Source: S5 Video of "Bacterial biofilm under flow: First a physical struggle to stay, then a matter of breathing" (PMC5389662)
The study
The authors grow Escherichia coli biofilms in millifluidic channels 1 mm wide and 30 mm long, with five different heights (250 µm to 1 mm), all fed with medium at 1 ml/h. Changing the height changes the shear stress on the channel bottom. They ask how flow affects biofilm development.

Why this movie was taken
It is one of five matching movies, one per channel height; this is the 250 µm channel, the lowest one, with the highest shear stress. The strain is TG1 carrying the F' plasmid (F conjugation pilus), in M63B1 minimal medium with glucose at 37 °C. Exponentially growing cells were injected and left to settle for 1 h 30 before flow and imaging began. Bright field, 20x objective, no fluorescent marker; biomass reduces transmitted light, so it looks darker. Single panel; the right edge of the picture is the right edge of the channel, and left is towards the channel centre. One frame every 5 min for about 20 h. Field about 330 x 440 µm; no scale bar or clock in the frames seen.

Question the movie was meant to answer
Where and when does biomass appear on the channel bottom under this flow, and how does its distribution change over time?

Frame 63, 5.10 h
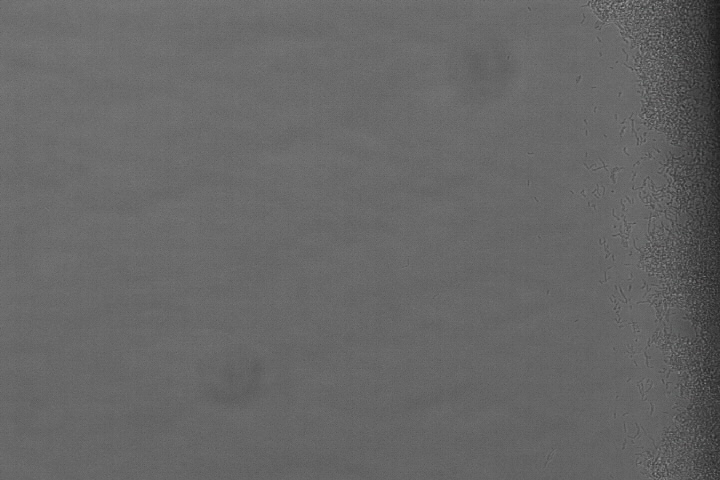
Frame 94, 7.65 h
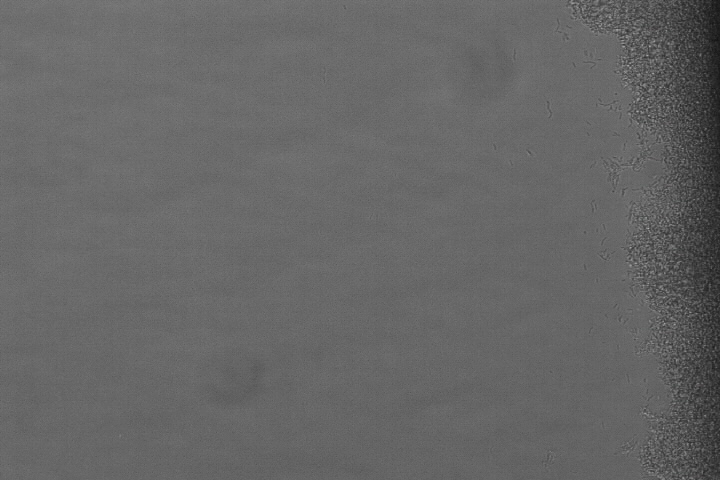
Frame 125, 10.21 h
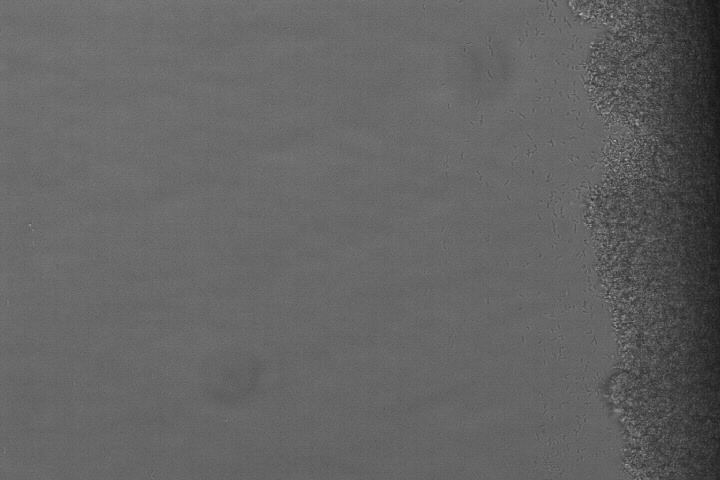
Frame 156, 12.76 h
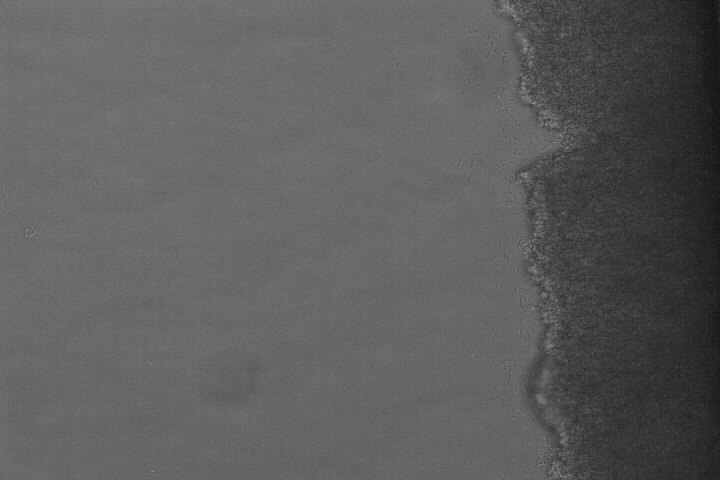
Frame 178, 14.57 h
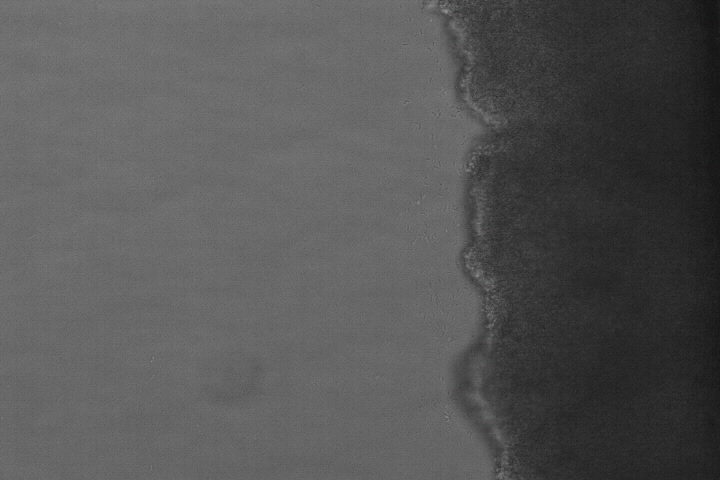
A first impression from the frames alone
A single sudden event rearranges the whole band within 5 min, yet most biomass stays. Frames: between about 9.47 and 9.55 h the cell pattern changes along the entire band, the outermost projection is cut back by about 20 µm, a rounded out-of-focus lobe appears, and floor clusters are stripped. Growth is gradual before and after. Inference: a pressure or flow surge, or a passing air bubble, sheared and partly redeposited a cohesive soft material. Survival of nearly the full band suggests a yield-like rather than brittle response at this age.

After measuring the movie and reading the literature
A biofilm edge reshuffles between two frames
In one of 243 five-minute steps of one movie, a young bacterial film along a channel wall is reshuffled and loses about 15% of its light-blocking material, yet most stays and the loss is made up in 15 to 20 minutes; what did it was not seen.

The tests that would settle the cause cannot be run: there are no pump or bubble records, no images inside the five-minute gap, no depth sections and no known load. The event itself is seen clearly, once, in 1 of 243 steps of this movie.

For nine hours the E. coli film along the wall thickens gradually and its cell pattern can be followed between frames. Between frames 116 and 117 band correlation drops to 0.02 and returns to 0.47 in the next pair, the deepest dip of the movie after removing stage jitter. None of 18 large blocks can be found again. Close to the wall a weak residue of pattern may survive, so the reshuffle is not shown to be complete. The edge loses about 20 um at the top, about 10 um at the bottom, and gains up to 18 um where a defocused lobe appears. Two floor clusters vanish, although the number of floor objects does not fall.

A stage jump along the wall could imitate everything. It is excluded: two blemishes follow the stage jitter of the cells, so they belong to the sample, and they stay within about 0.7 px. Cells are sharp before and after.

Absorbance drops 15% and is recovered by frame 120; the footprint shrinks 3.5%. The drop is unmistakable in the second 40 um strip but barely above jitter in the strip at the wall. The outline still resembles the old one (r = 0.75). Repacking in place and replacement within a similar outline cannot be separated.

A mechanical disturbance is likely. I lean to an air plug at about 40%: the paper says flow does not enter the biofilm, and no other movie jumps at the same frame, though a shared run is not established. A surge in this channel is nearly as likely; the movement map shows no flow-directed displacement. A yield-like response is not shown.

No clean repeat exists: 0 of 4 other movies. The 350 um movie has one candidate, frame 185-186, but it gains absorbance and a stage jump is not excluded.

The text, Fig 2 and S5 Fig do not report the event; Figs 5 and 6 were not opened. The nearest known work, Jang et al., used a bubble to rearrange 8 h Pseudomonas biofilms without detaching them. What remains new is one accidental case in another species, of unknown cause. Its use is a caution that growth movies can contain unreported resets.

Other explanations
1. Flow or pressure surge in this channel (tubing handled, clog released), about 30%. For: gains and losses alternate along the flow axis; weak secondary profile peak at -40 to -55 px, downstream. Against: that peak is 0.34 and no texture block follows it. A pump-wide surge is disfavoured if the movies share a run (unknown).
2. Biofilm slid in from upstream by more than the field, or an upstream clump landed, about 15%. For: no texture match, new out-of-focus lobe. Against: envelope correlation 0.75 at zero shift.
3. Stage jump along the channel, under 3%. Against: sample-fixed blemishes.
4. Focus change or spliced frame, under 2%. Against: sharp cells, steady background (106.52 to 106.64), new state persists and grows.
5. Active dispersal by the cells, about 2%. Against: too fast for a reshaping with local gains of up to 18 um.

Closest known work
PMC5460265 (Jang 2017; opened, passages read) is nearest. Same: a brief mechanical insult to a young biofilm in a microchannel mostly rearranges cells at 8 h without detaching them; 4 h films lose most cells; 12 h films are unchanged. Differs: P. aeruginosa PA01 monolayer patches, controlled air bubble, regular holes of about 15 um. What is left as new: only that a similar rearrangement, cause unknown, occurs once in a denser E. coli TG1-F' edge band.
Not opened (openings or abstracts in search results only): PMC6428822, comment on bubbles and biofilm patterns; PMC3856045, Pseudomonas biofilms at 9.42-320 mPa, daily detachment counts; PMC12844980, S. aureus growth, exodus and regrowth under flow; PMC7156450, biofilm rheology.

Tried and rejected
- Coherent slide: band phase correlation gave (72, 9) px, a downstream slide, but correlation only 0.057 and no support in local blocks.
- Local rotation of patches: 1 block of the scan above the null maximum (0.46 against 0.43), rest not.
- Stage jump: first thought possible; excluded by sample-fixed blemishes.
- Wall-shading fit for x position: confounded by growing biomass, not used.
- Residual floor-cell correlation: near zero even in control pairs, not used.
- Unmatched-frame dips in S1-S4 came largely from stage jitter or opacity; the jitter-compensated measure does not flag the visible S4 step at 185-186, so absence in dense frames proves nothing.
- Floor counts from frame 129 on are invalid, front segmentation fails.
- Growth rate 0.74, 0.58, 0.42 per h in successive windows declines continuously and cannot be blamed on the event.

